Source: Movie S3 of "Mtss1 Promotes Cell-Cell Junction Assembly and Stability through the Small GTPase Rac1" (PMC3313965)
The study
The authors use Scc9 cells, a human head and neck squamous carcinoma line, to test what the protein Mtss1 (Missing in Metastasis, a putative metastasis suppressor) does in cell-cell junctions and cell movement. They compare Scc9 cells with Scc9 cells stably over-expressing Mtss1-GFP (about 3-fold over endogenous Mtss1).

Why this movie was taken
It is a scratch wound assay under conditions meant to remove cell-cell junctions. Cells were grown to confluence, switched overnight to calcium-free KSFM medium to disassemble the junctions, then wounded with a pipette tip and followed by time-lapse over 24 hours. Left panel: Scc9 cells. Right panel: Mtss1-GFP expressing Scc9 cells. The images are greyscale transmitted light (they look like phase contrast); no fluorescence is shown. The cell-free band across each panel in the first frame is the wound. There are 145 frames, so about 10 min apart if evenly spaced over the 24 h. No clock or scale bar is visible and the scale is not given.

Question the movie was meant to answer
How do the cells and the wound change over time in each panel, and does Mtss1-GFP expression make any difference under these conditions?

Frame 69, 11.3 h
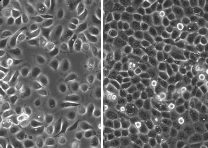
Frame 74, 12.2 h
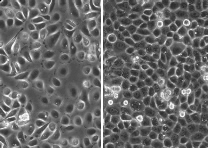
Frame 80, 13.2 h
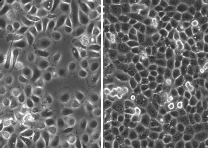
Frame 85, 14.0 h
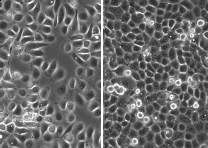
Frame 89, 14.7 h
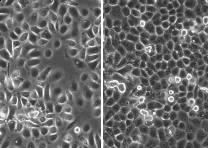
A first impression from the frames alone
The lower Mtss1-GFP sheet may keep flowing across the closed wound. Seen: from about 11.3 to 17 h several landmarks low in the sheet shift together toward the upper sheet, by roughly a tenth of the field height by eye. They include a small anchored sphere, the bright chain, other spheres and, for part of the time, a flat vesicle-filled cell that looks embedded in the layer. A sphere near the outer edge of the upper sheet moves mainly sideways between about 12.3 and 14 h, so rigid field drift does not explain everything. Inference: the two sheets may go on converging after they meet, because front-rear polarity persists or because one side is denser and pushes. The notes treat the sheet as settling after closure. A sustained coordinated flow in low calcium would point to residual mechanical coupling or to pressure from crowding. The landmarks are few, and most may lie on top of the sheet.

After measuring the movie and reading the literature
One cell sheet keeps advancing after closure
In one filmed scratch, the two sheets of Mtss1-GFP tumour cells did not settle when the gap closed at about 7 hours: they kept converging until about 14 hours, and then almost the whole layer moved in the lower sheet's direction until about 20 hours.

What cannot be tested comes first: the movie has no polarity, force or junction marker, one field per line, and no floor marks after closure. Cause is therefore inferred. One test went against the simplest cause, a push by the denser side.

The motion itself is clear. The Mtss1-GFP gap closes at about 7 h, yet the sheets keep running into each other: at 8-10 h the top of the field moves down at 6.7 px/h and the bottom up at 7.8 px/h. Convergence ends by about 14 h. Then almost the whole layer moves up at 2-4 px/h until about 20 h, and stops. Following dark cell bodies gives counts: in the lower third 31 of 32 tracked cells rose between frames 69 and 87, and 26 of 34 between 87 and 103. In the upper third only 12 of 32 rose at first, then 30 of 30. About half the starting cells were lost. Masking loose spheres changes nothing, and an embedded cell rises 32 px.

Drift cannot make two sheets converge. For the later upward phase it is unlikely, not excluded: before closure, floor debris moved at most about 2 px from frame 10 to 34, and the neighbouring panel flows the other way.

At closure the lower Mtss1-GFP sheet was 5-16% denser, and in Scc9, which drifts weakly down, the upper was slightly denser. That fits colliding epithelia, where denser tissue displaces the other for 15-20 h (PMC9276766). But the Mtss1-GFP ratio falls below 1 from frame 61 and stays there in all five later windows while flow continues upward. Lasting polarity or a push from outside the field fits better, and is untested.

The residual-coupling idea is weak. The Mtss1-GFP sheet is more ordered, but mostly through the sheet-wide profile. It is also denser, and the paper's Figure 2D shows no clear junctional E-cadherin in either line after overnight low calcium. Counted compaction is also smaller than the flow predicts, so exact speeds deserve caution.

All figures of the source paper were viewed. None shows this assay, and the passages read say only that closure rates were similar. Low-calcium keratinocyte sheets that keep speed but change order are known (PMC6131553). So the observation is real and apparently unreported in its source, but it is a single case of a known kind of behaviour. Movie S2 cannot test repetition.

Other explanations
1. Stage drift for the late upward phase: about 0.08. For: no fixed marks after closure, rows move nearly together. Against: at frames 95-104 the lower rows go +0.5 and +1.6 px/h while upper rows go -3 to -4; the other panel goes the other way. Drift cannot make the convergence to 14 h.
2. Loose spheres on top: rejected; masked flow and tracked cell bodies agree.
3. Visible density difference pushes throughout: about 0.3 for the early phase, contradicted later (5 of 5 later windows below 1).
4. Residual junctional coupling, Mtss1-dependent: about 0.1 as the main cause. For: polarity 0.59 vs 0.22 at frames 69-103; Mtss1 strengthens junctions in the paper. Against: with the row mean removed, sideways correlation is short in both lines (0.19 vs -0.01 at 12 px); Mtss1-GFP is denser (about 12 vs 9.6 cells/1000 px); Figure 2D shows no clear junctional E-cadherin in either line after overnight low calcium. n=1 field per line.
5. Growth by division: not tested.

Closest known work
PMC9276766 (opened), nearest: colliding epithelial sheets; denser or wider tissue displaces the other, with directed boundary motion for 15-20 h. Same: sheets of one cell type shift after contact over a similar time. Differs: patterned tissues with free outer edges, replicated; identical pairs turn from convergent to divergent shortly after collision, whereas here convergence lasts about 7 h; here late flow does not follow the visible density difference.
PMC6131553 (opened): HaCaT sheets at varying calcium; maximum speed is not significantly changed while ordered migration changes with calcium. Differs: serum/EGF stimulation, no wound.
PMC10173786 (abstract in search only): MTSS1 and junction integrity in MDCK.
PMC3313965: source, does not report it in the passages read.
Left as new: only the case, a scratch in calcium-free medium with Mtss1-GFP Scc9 cells.

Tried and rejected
One-hour block matching gave incoherent vectors and was replaced by 20-min matching. No usable dish-fixed marks were identified after closure. Longer sideways correlation in Mtss1-GFP mostly vanished with the row mean removed. Density as the driver throughout: failed in the late phase. Compaction: counted rise smaller than flow predicts. Extrusion at the join: bright bodies rise from 1.3% to about 5% of the Mtss1-GFP panel, but extruded, dead and dividing cells cannot be told apart and Scc9 has many too. Withdrawn from my first version: join moving 'three to four cell widths', because the join is unmarked and long tracers are less reliable (131 of 308 pass).

